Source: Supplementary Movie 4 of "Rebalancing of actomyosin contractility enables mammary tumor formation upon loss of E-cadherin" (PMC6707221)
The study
The authors switch off the E-cadherin gene (Cdh1) in mouse mammary epithelial cells, using Cre driven by the Wap promoter, and follow the cells in the living gland and in culture. E-cadherin is a cell-cell adhesion protein that is lost in invasive lobular breast cancer.

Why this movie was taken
It belongs to the first attempts to culture mammary epithelium isolated from Wcre;Cdh1F/F;mTmG mice. It is a time-lapse of merged bright field (grey) and GFP (green). GFP marks cells in which Cre has recombined the mTmG reporter, and which are therefore expected to have lost E-cadherin; E-cadherin itself is not imaged. Cells without GFP have not switched the reporter; their mTomato is not shown. The text cites the movie for cultures before a ROCK inhibitor (Y-27632) was tried, so probably no inhibitor is present, but the caption does not say so. Single panel, 433 frames; the printed clock runs from 00:00 to 72:00, read as hours:minutes, which gives about 10 min per frame. Scale bar 100 µm.

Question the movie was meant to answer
How do GFP-positive and GFP-negative cells behave over time when cultured together?

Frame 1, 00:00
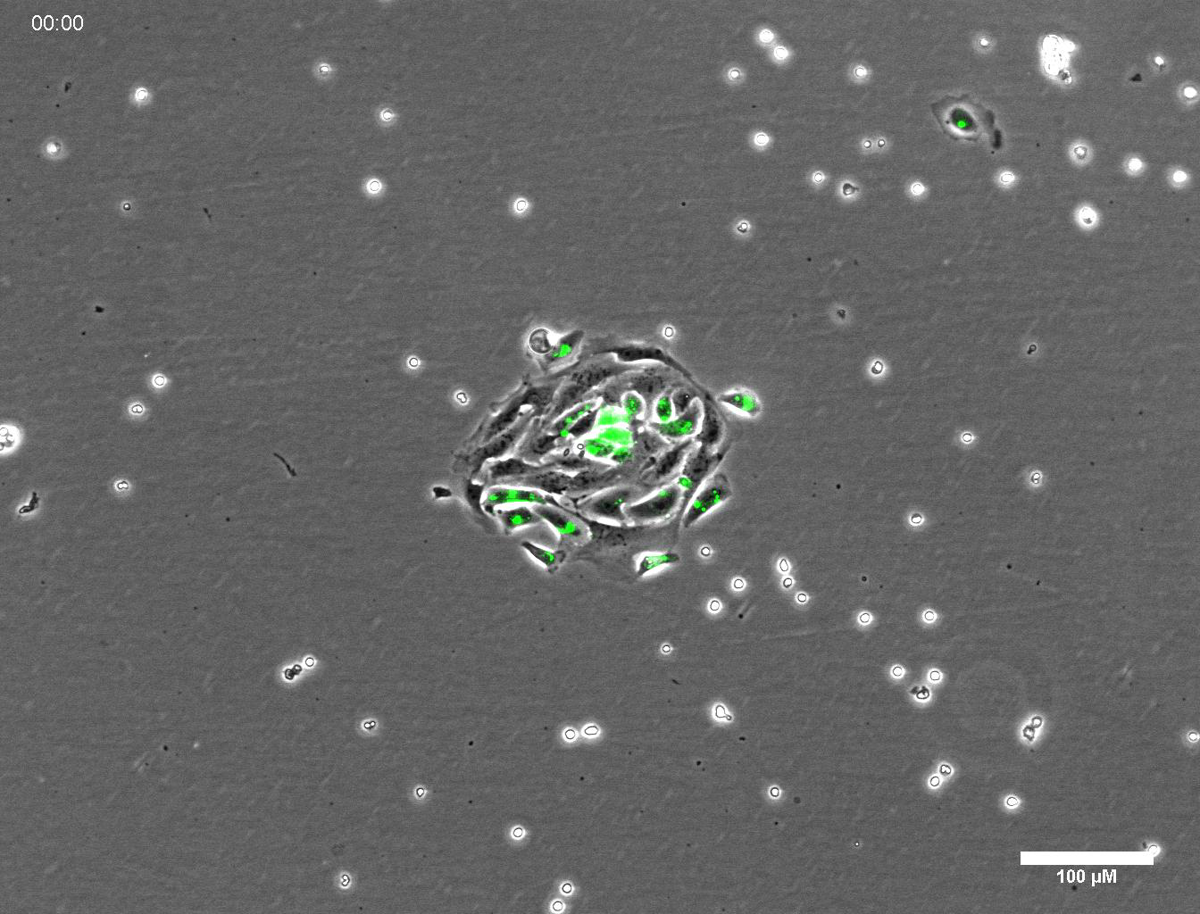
This is a small island of mouse mammary epithelium, about 200 µm across, that has attached and spread in culture. Normally E-cadherin on neighbouring cells binds across their contacts and, through catenins, links to actin. This holds the sheet together and balances the pull of each cell's actomyosin. In this mosaic, GFP reports that Cre has recombined the reporter. GFP-positive cells have therefore probably lost Cdh1 as well, though the two recombination events can be uncoupled and residual protein could outlast the gene. The culture tests whether such cells can stay integrated, migrate and survive beside GFP-negative neighbours, which serve as an internal control.

At the start the two populations are still together but already differ. Most GFP-negative cells lie flat and closely apposed, forming much of the island's body and edge. Many GFP-positive cells are outlined by bright phase halos, a sign of thicker, less spread cells with looser borders. Some cluster near the centre, perhaps on top of the sheet, while several spindle-shaped ones sit at the rim, barely attached to it. One GFP-positive cell has spread alone, away from the island, so attachment to the substrate does not require neighbours. The small round bodies scattered around are unspread, probably blood cells or dead cells from the preparation. A single frame cannot show whether the rim cells are leaving or never joined.

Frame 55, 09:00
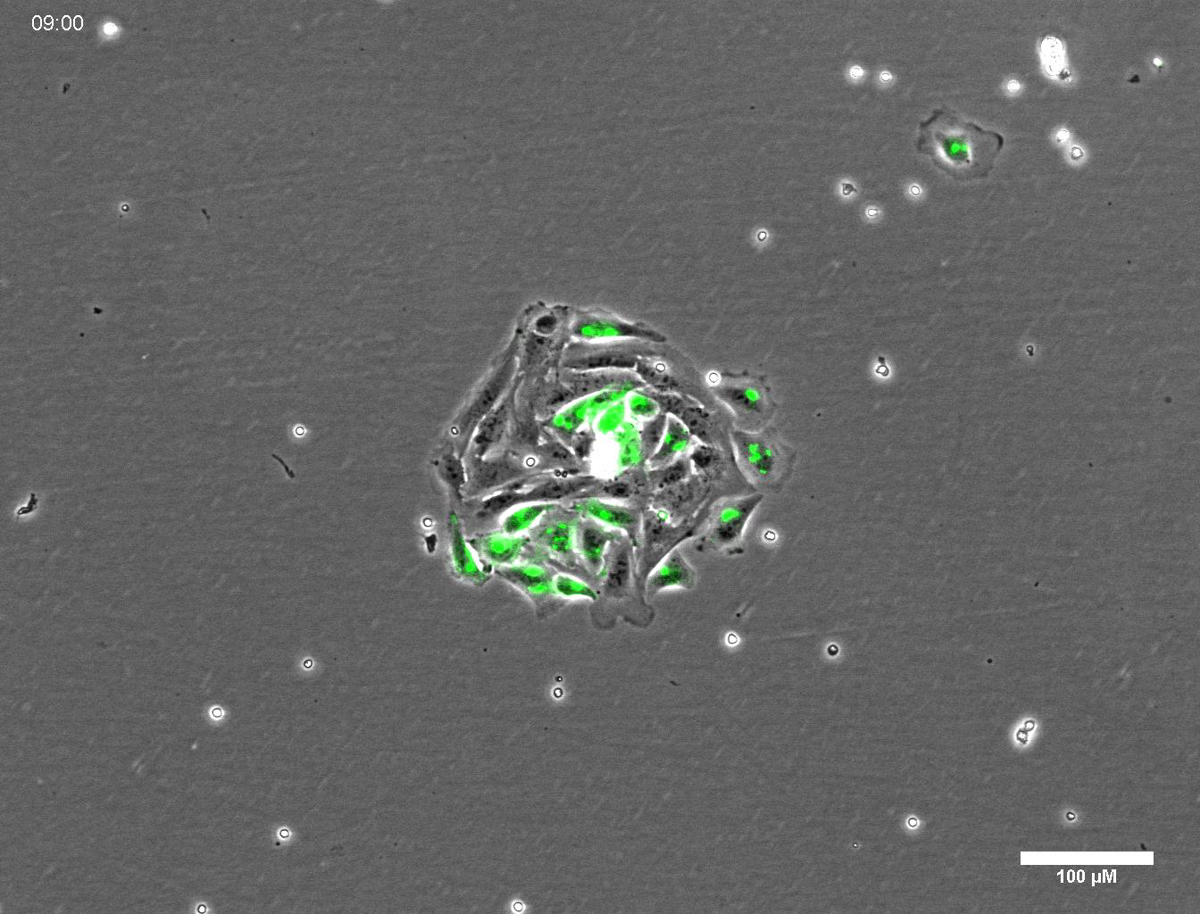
The island is spreading outward, and cells of both genotypes take part. GFP-negative cells at the lower edge push out broad lamellipodia, probably driven by Rac and Arp2/3 actin assembly. The spindle-shaped GFP-positive rim cells have flattened into fans with thin leading edges, so integrin-based adhesion and protrusion work in them. One GFP-positive cell from inside the right margin seems to have moved out to the rim, which suggests looser attachment to its neighbours. Yet the rim cells stay beside the island instead of scattering; residual E-cadherin or other cadherins such as P-cadherin could hold them. The lone cell also spreads widely but travels little.

A cell in the lower GFP-positive group rounded up by 04:00, and two GFP-positive cells lay in that spot by 05:00 and had spread by 06:00, which fits mitosis. Another very bright, rounded cell is now in the central cluster; it could be dividing, dying or being extruded. The scattered round bodies keep shifting and thinning out, so most are loose, not attached.

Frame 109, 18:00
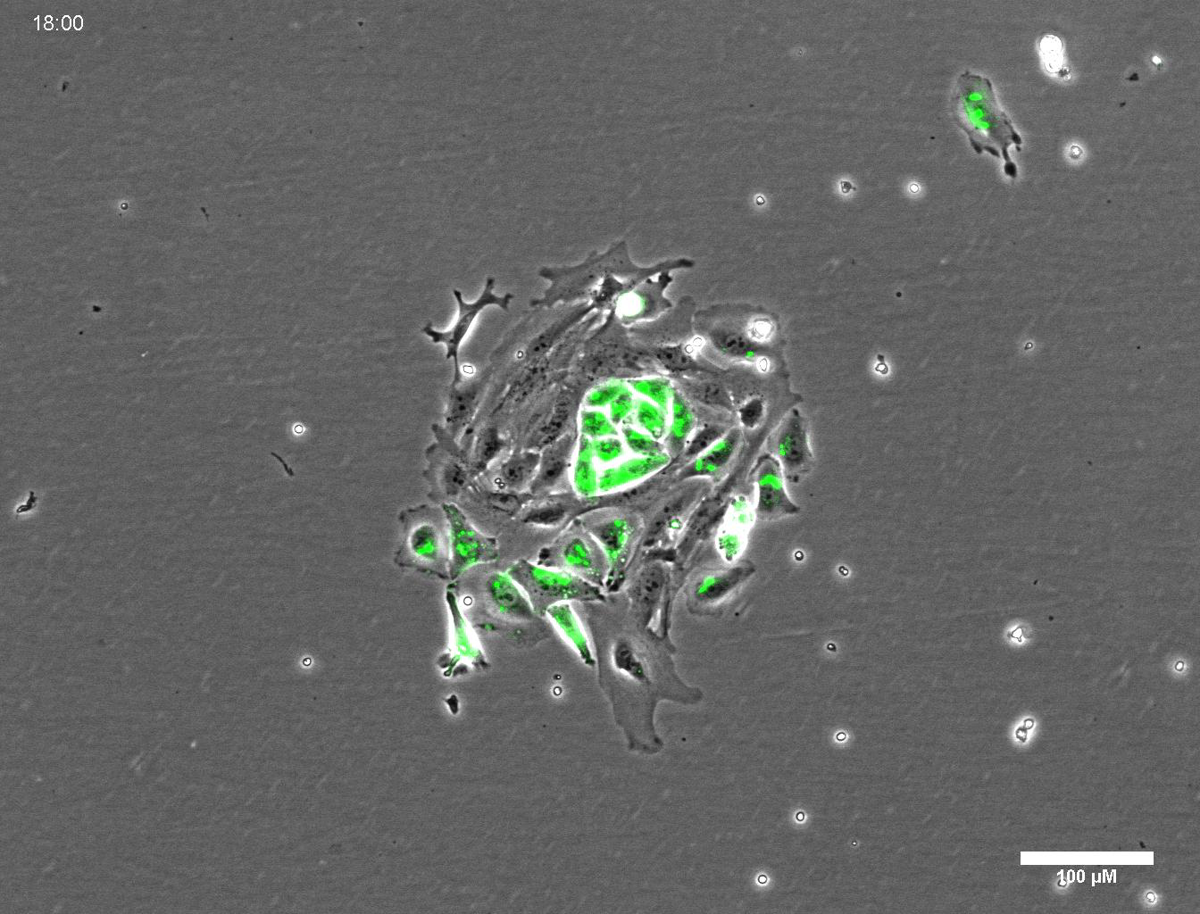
The GFP-positive cells now show two behaviours. Those in the centre have multiplied and drawn into a compact, smooth-edged patch of about ten thick cells. Very bright, rounded cells came and went there around 09:00, 12:00, 13:30 and 16:30 while the patch filled with more cells, so the earlier one was most likely dividing. Such cohesion need not mean that E-cadherin remains: human MCF10A breast cells without CDH1 keep contacts and raise P-cadherin (PMC4131020). Otherwise only the reporter may have recombined. The patch may also be luminal cells, which Wap-Cre targets, sorting from flatter, perhaps basal-like, GFP-negative neighbours.

GFP-positive cells at the lower and outer margins instead loosen: gaps open, and one stretches away on a narrow, contracted body. Rim cells also divide: one on the right rounds at 13:50 and is a pair by 14:20, and its neighbour rounds at 17:30 and is cleaving by 18:00. The top rim cell rounds within 10 minutes at 16:00 and lengthens at 16:40; from 17:00 flat cytoplasm reappears beside a ball that stays round. It probably divided too, with only one daughter respreading.

Motility is not specific to GFP-positive cells, since a GFP-negative cell extends far below and another becomes branched at the upper edge. The lone cell has polarised, trailing a tail.

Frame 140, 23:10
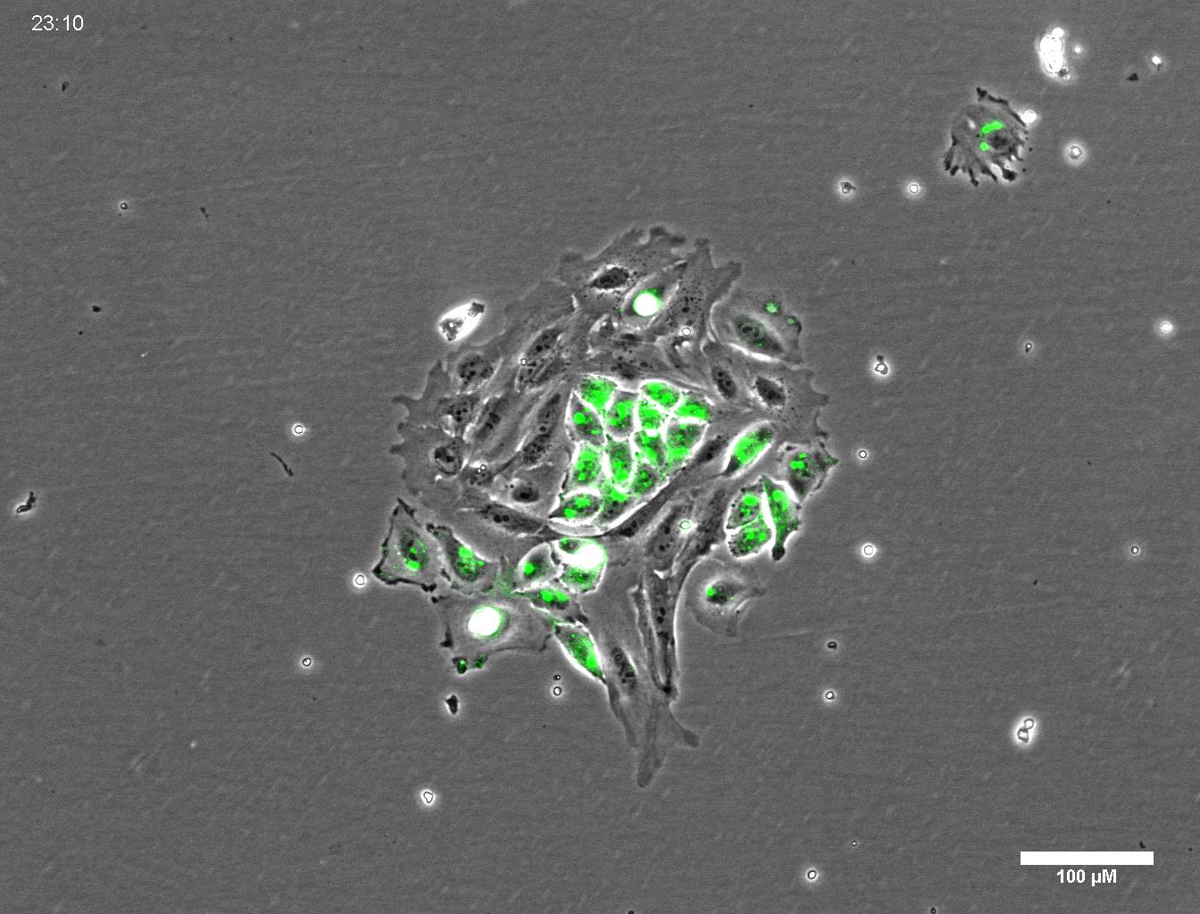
GFP-positive cells keep dividing, but some of the products fail to respread. The right rim cell completes its division, leaving two spread cells by 18:50. Another beside the lower group rounds at 21:20 and is a pair by 22:10. The central patch also gained several cells after brief rounding, yet stayed cohesive, so whatever joins these cells survives repeated division.

Other rounded cells do not recover. Just below the patch a cell rounds at 18:20 and becomes a doublet by 19:30; one half spreads by about 20:30, while the other is still a ball. The top rim shows the same outcome: a ball that has been round for seven hours sits on a spindle-shaped cell, probably its sister. Separately, the stretched lower-left cell collapses into a ball between 18:20 and 18:30 and stays round while a spread neighbour slides under it. Respreading after mitosis needs fresh substrate adhesion and a fall in cortical tension. Weaker adhesion or excess actomyosin contraction after losing junctional restraint could prevent it, but neither is imaged.

Shrinkage is not exclusive to GFP-positive cells: the branched GFP-negative cell at the upper edge has also shrunk, its fate open, while its neighbours extend lamellipodia. The lone cell has lost its tail and polarity, but remains spread.

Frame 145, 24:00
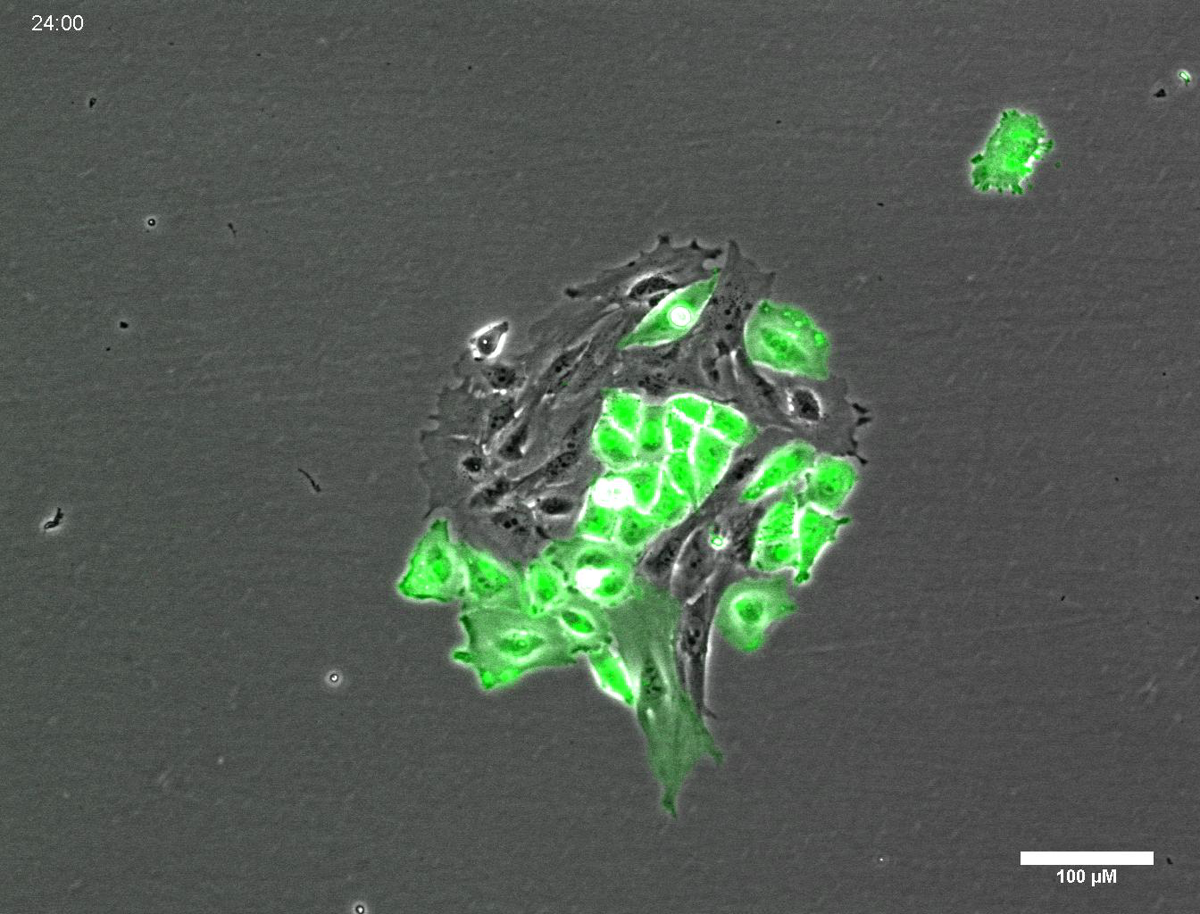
The GFP-positive population is larger and more spread than it looked. Its signal jumped in every cell within 10 minutes as nearly all loose bodies vanished, so this is an imaging change, probably at a medium change, not new recombination. mTmG GFP is membrane-targeted, and whole cells now show rather than their brightest internal pools; GFP-positive cells cover nearly half the island. The long flat cell extending below, which I called GFP-negative, carries dim GFP, so recombined cells can also spread thinly; its slender neighbour and most of the upper-left sheet remain negative.

The lower-left ball is gone. It was the stretched cell that had collapsed at 18:30, so after more than five hours as a ball it had no firm hold and was probably washed off with the loose bodies. A spread GFP-positive neighbour with an intact nucleus is left in its place. The top ball survived the same disturbance and still lies on its spindle-shaped GFP-positive partner, so some attachment persists there.

In the cohesive patch, one cell rounded by 23:50 and remains so, perhaps entering mitosis.

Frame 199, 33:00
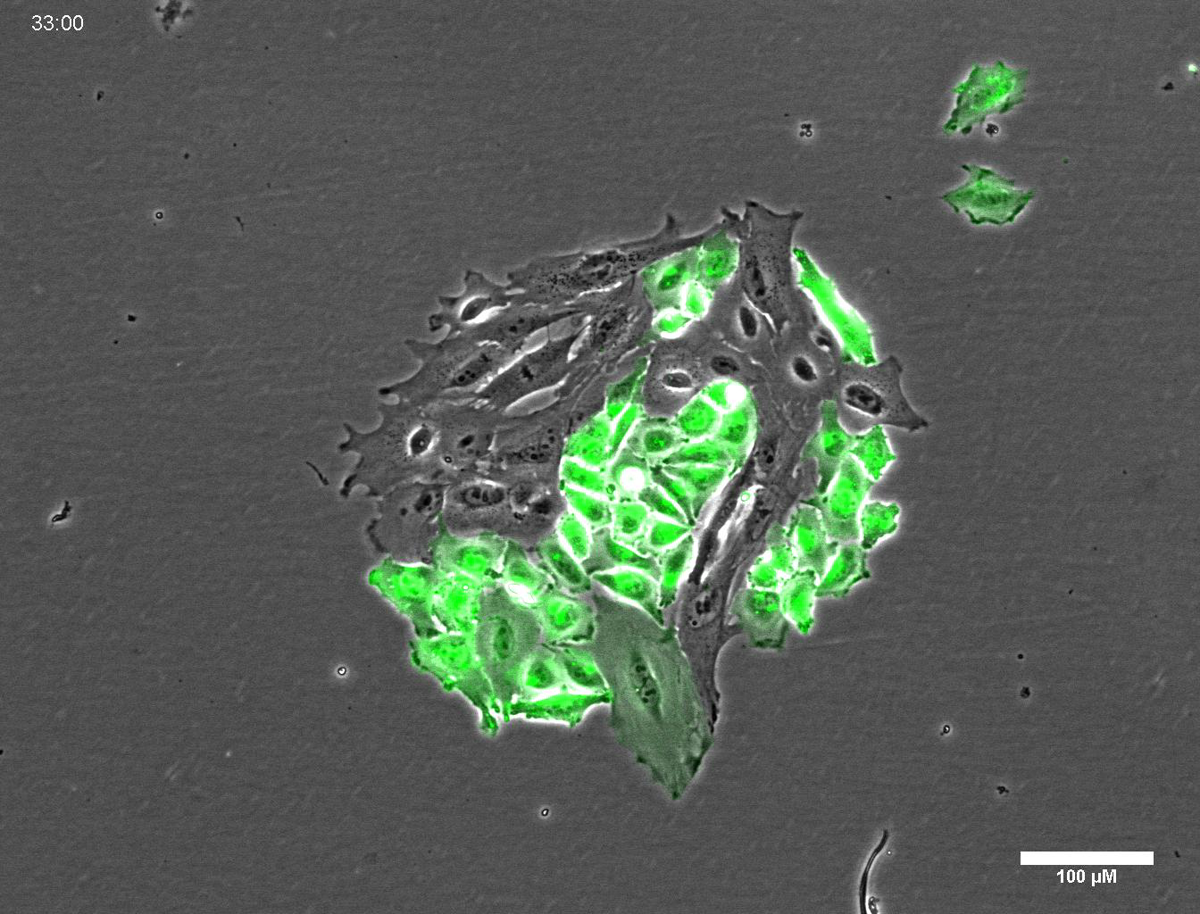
The GFP-positive cells are in a wave of division. Bright rounded cells appear in every GFP-positive group, rising from about three at a time before 28:00 to about twelve from 30:00, and several of their positions are soon occupied by additional spread cells. By 33:00 the central patch, right rim and lower group each hold more, smaller cells. Reporter switching therefore does not block proliferation here; GFP-negative cells mainly spread wider, with few obvious roundings.

The isolated cell shows division without neighbours. It contracted by 25:30, rounded at 26:00 and was two cells by 26:40, and its daughters stayed side by side until about 30:00 before moving apart. Weak adhesion after E-cadherin loss could allow this, but sparse normal cells also separate. The central patch keeps its contacts, although one cell extends from its top and its outline is less compact. A cell at its upper tip rounded at 31:10 and lengthened at 31:30, and one round body remains there. Slits also open between GFP-negative cells, so loosening is not genotype-specific.

Long rounding or shrinkage is not always death: the shrunken GFP-negative cell has respread, and the top ball flattened by 26:00 after about ten hours. That site rounded again at 30:30 and now holds about four GFP-positive cells.

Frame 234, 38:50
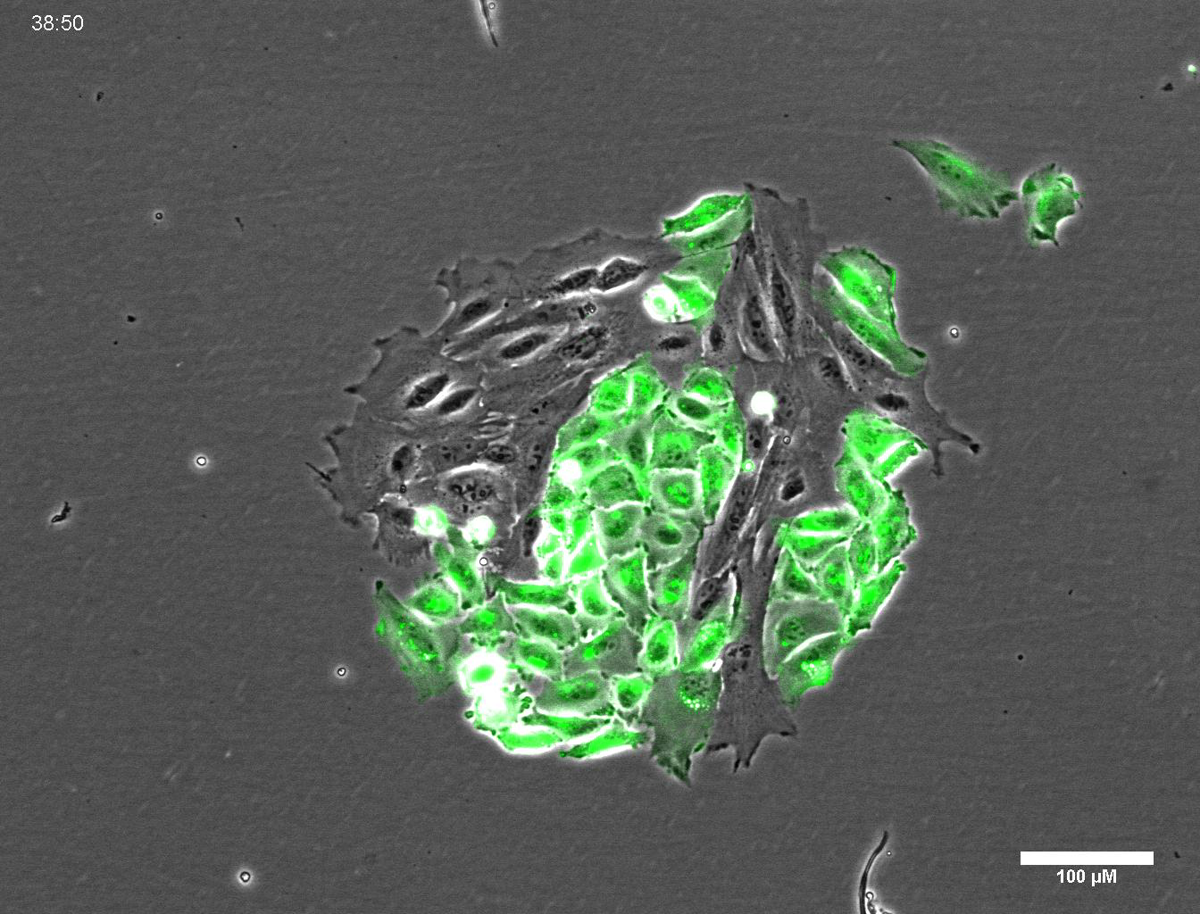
The GFP-positive cells are packing into continuous sheets instead of dispersing. After bright roundings around 34:00, the ragged right rim gained cells and closed up into a compact group with straight shared borders, while the growing central patch joined the lower group. These contacts still imply working adhesion, from P-cadherin or from E-cadherin that was never lost, and a GFP-negative strip continues to separate the centre from the right rim.

The large, flat, dim GFP-positive cell below pulled in abruptly between 37:40 and 37:50, rounded, then partly respread by 38:50 as neighbours occupied its space. Actomyosin contraction, weakened substrate adhesion or mitotic entry could cause this.

Some daughters fare worse. A GFP-positive cell at the left rim rounded at 34:20 and had become two by 36:10, but by 37:30 both were round and have not respread. The round body left by the earlier rounding at the central patch's edge has also stayed round for about six hours, so it is probably extruded or dead.

GFP-negative cells round and contract too: several near the upper right rounded at 34:00 and had reflattened by 35:00, and an upper-left edge cell collapsed at 36:10 and was spread again by 37:10. The isolated daughters have drifted back until their tips nearly touch.

